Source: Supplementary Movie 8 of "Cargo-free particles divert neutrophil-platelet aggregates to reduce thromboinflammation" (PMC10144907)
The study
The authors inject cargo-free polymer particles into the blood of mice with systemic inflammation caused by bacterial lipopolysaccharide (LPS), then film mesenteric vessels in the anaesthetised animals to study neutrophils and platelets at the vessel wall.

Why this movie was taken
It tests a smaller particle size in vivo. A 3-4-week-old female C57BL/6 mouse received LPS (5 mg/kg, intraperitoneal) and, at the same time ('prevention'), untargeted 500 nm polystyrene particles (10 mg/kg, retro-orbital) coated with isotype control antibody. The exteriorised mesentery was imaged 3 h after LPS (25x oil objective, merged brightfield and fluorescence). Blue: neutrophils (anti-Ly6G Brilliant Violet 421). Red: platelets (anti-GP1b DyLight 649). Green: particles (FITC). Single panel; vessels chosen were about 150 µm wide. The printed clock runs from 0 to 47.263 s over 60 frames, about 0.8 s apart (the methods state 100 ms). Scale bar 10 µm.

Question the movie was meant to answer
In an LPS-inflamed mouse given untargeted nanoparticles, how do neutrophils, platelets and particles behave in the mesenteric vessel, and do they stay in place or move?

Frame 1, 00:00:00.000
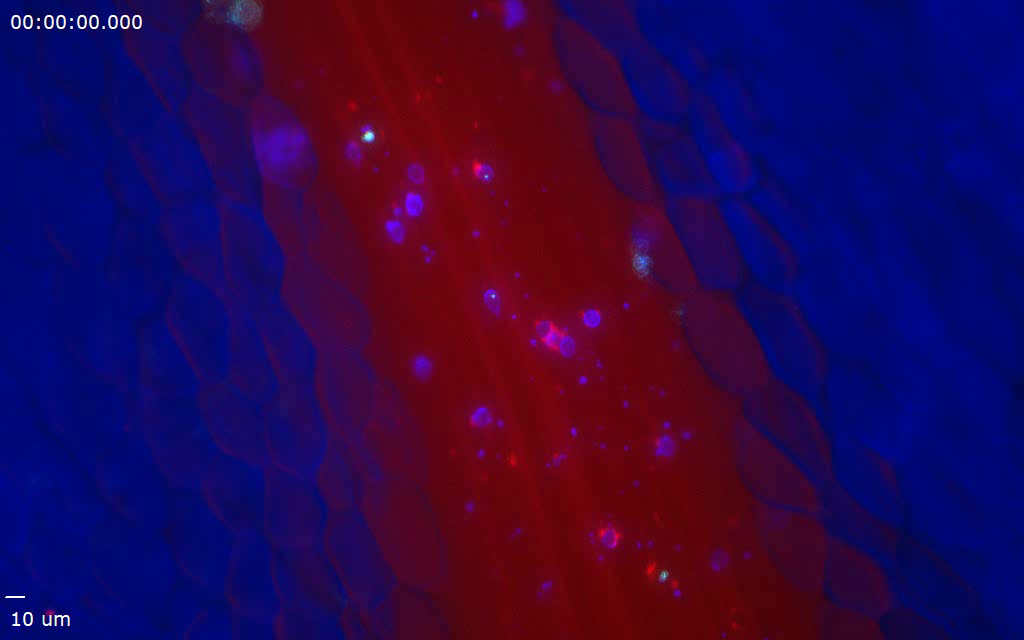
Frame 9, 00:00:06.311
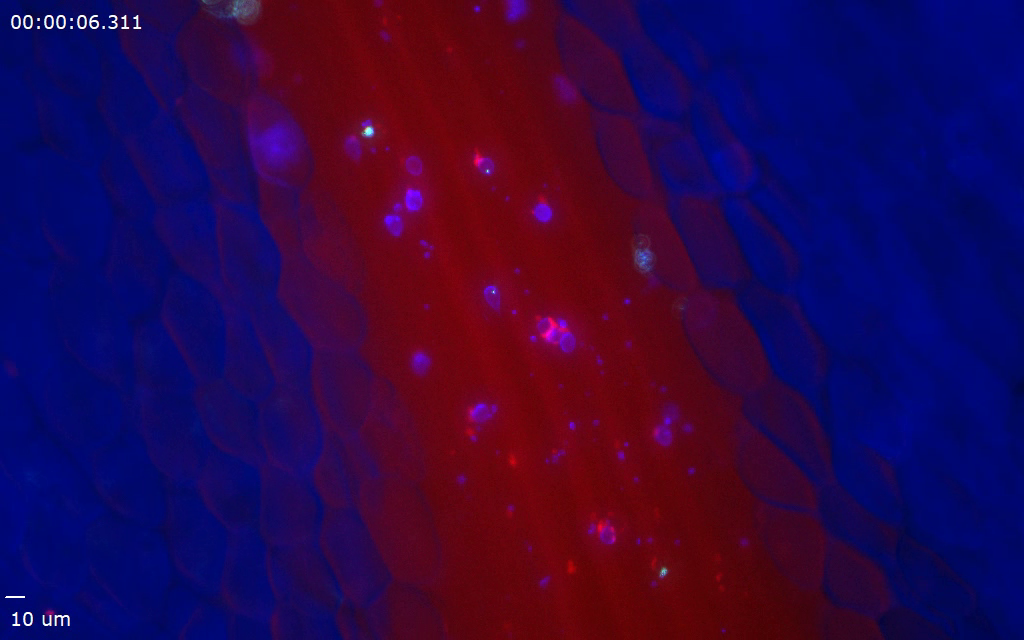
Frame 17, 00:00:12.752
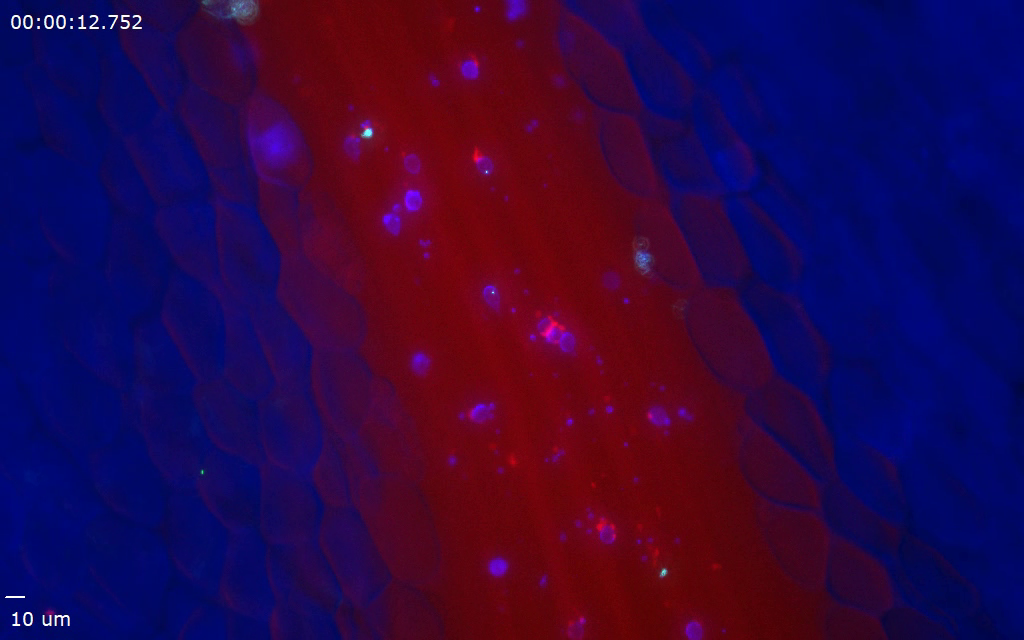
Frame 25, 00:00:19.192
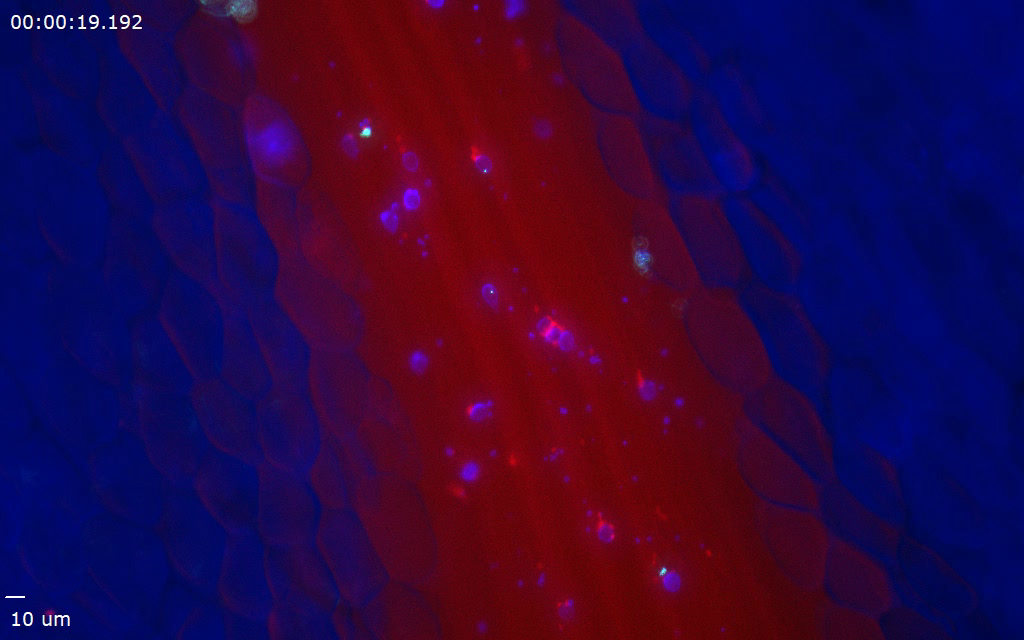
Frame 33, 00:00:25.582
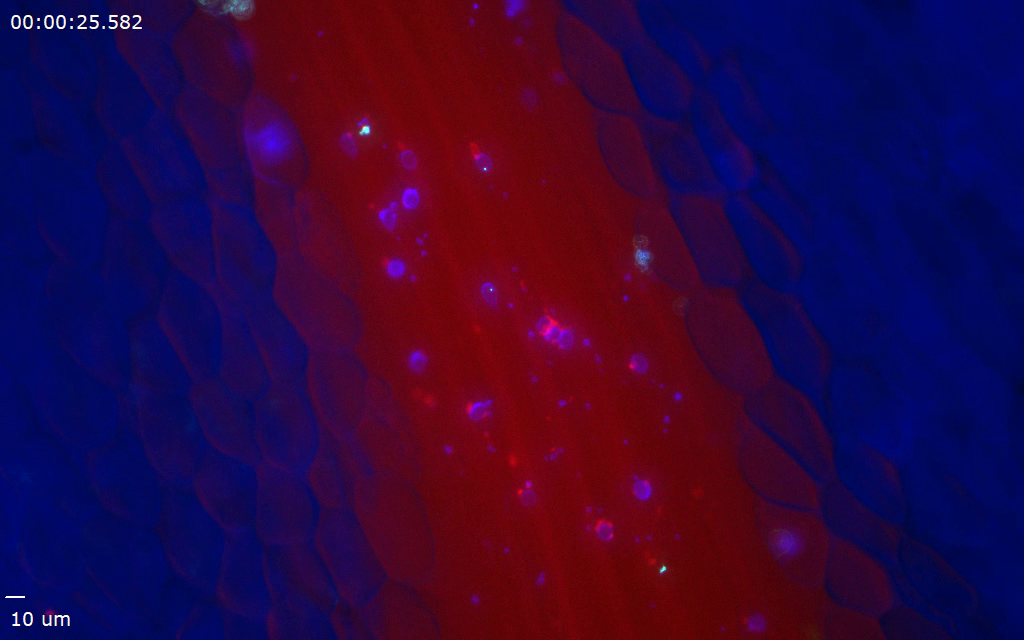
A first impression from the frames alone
One neutrophil runs the recruitment sequence backwards: near-arrest, creep, then fast rolling while carrying platelets. Seen: frame-to-frame positions suggest that the 'side-wall neutrophil' of the early notes is the same cell as the later GP1b-bearing roller, a link the notes did not make. It barely moves for about 4 s, creeps at roughly 1-4 µm/s for about 30 s, gains a GP1b patch from about 18 s, accelerates to about 20 µm/s near 38 s, and travels with another roller at the end. Known: the usual order is rolling, slow rolling, arrest. Inference: integrin-supported adhesion is being lost or never matured, and platelet binding came before release rather than arrest. Platelets may add drag or occupy PSGL-1, or the cell may have reached wall with less ligand.

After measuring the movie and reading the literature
A slow-rolling neutrophil speeds up, then slows again
One neutrophil that inched along an inflamed vessel wall for about 37 seconds while holding platelets rolled several times faster for a few seconds and then slowed again, which looks like ordinary jerky rolling rather than the recruitment sequence running backwards.

Against the finding first: the fast phase is transient, the platelet signal is there from the start, and the platelet-trigger idea fails when all docking-like events are counted. Integrin state cannot be tested in this movie.

The first reader joined two notes into one cell, and that join is right. The neutrophil near the right wall at frame 1 can be followed to frame 59. A blurred cell crosses it at frames 6-9, but the sharp cell with its red edge spot remains. With stage shift removed it creeps at 0.7-0.9 um/s for 10 s, moves at 1.5-4 um/s until 37 s, and then makes steps of 11-23 um/s from 37.6 to 40.9 s. By 45 s it is back near 4 um/s, before another roller catches it, and it is still in view at frame 60. It was slow-rolling, not arrested.

A recruitment sequence running backwards should end in release. This looks like stop-and-go rolling. Two of 26 moving tracks in the movie show slow-then-fast, and both slow again; the second creeps for 10 s, bursts twice to about 19 um/s and returns below 2 um/s. One cell in 1 of 5 other movies does so more mildly; the other hits were identity swaps. Movies 1, 3 and 4 had nine movers in all, so their silence says little.

Vessel-wide flow did not change, since a neighbour crept throughout. Wall properties may contribute: several cells roll fast downstream, although the follower was also faster upstream. In the target, red and speed rise together over time (rho 0.48), but their frame-to-frame changes do not (rho 0.0), and across the movie speed rose in 4 of 8 docking-like events. No bound particle is visible: green on the cell is 6-15 grey levels, against 183-248 on bead-bearing spots.

The source paper counts adherent and moving neutrophils; Supplementary Fig. 8, the figure for this experiment, shows only end counts. Jerky rolling and acceleration on tether breakage are established, and adhesion in mesentery is reversible under chemerin15. That tethers broke here is inference, and the burst is larger than published single-break jumps.

Conclusion: a correctly linked track with a wrong platelet timing and an over-read meaning. What is seen is one cell's speed history in one mouse; its cause is untested.

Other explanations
1. Local wall ligand or shear along the path (about 40% as a contributor; not exclusive). For: the follower and an earlier roller move at 6-25 um/s downstream of y about 315; target and follower both slow below y about 165. Against: the follower covered the upstream path mostly at 4-20 um/s, so place alone does not set speed.
2. Whole-vessel flow change (under 5%). Against: another neutrophil creeps at 1-4 um/s in the same seconds.
3. Platelets cause release by drag or PSGL-1 occupancy (about 5%). For: in the target red and speed correlate (rho 0.48, 56 steps), and docking at 18 s coincides with 2.0 to 4.4 um/s. Against: both trend with time, and frame-to-frame changes do not correlate (rho 0.0, p 0.99); speed fell to 1.5 with platelets attached; of 8 docking-like red rises in the main movie speed rose in 4 (Wilcoxon p 0.74); only 1 of 7 other cells that could be tested had a positive red-speed correlation at p<0.05 (cell 109, rho 0.51, p 0.03), uncorrected.
4. Loss or immaturity of beta2-integrin adhesion: cannot tell, no reporter.
5. Push by the follower (about 3%): well behind at onset, merges only at frame 58.
6. Bound particle (under 5%): no green on the cell, with a working control; internalised or unlabelled effects untested.
7. Identity swap (under 3%).

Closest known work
Nearest: PMC8230032 (opened), review describing jerky tumbling with rolling-velocity fluctuations and sudden acceleration on tether breakage, including intravital work; same class, but jumps ~2 um. PMC4928115 (opened): mouse neutrophils on P-selectin; each tether break gives a short acceleration; in vitro, no platelets. PMC3818079 (opened): chemerin15 detaches about half of adherent neutrophils in TNF-inflamed mesenteric venules and raises rolling velocity; shows reversibility, but drug-driven and population-level. PMC5116072 (opened): platelets bind intravascular neutrophils through P-selectin/PSGL-1 in lung and promote recruitment; no rolling-speed reversal. PMC9692129: abstract only. Left as new: only the trace of one platelet-bearing cell with a longer creep and larger burst.

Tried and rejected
Identity swap of the target. Stage drift: adherent cells share a common shift, which was subtracted, residual 0.3-2.4 px; whole-region registration was uninformative and a first landmark estimate degraded late. Vessel-wide flow. Platelet docking as trigger: 4 of 8 events, p 0.74. My earlier strong Movie 5 repeat and both Movie 2 hits: swaps. Two green-bead controls used wrong coordinates and failed; the corrected one works. Movies 1, 3, 4 are weak tests because few cells move; the same scan recovers the target in the main movie.

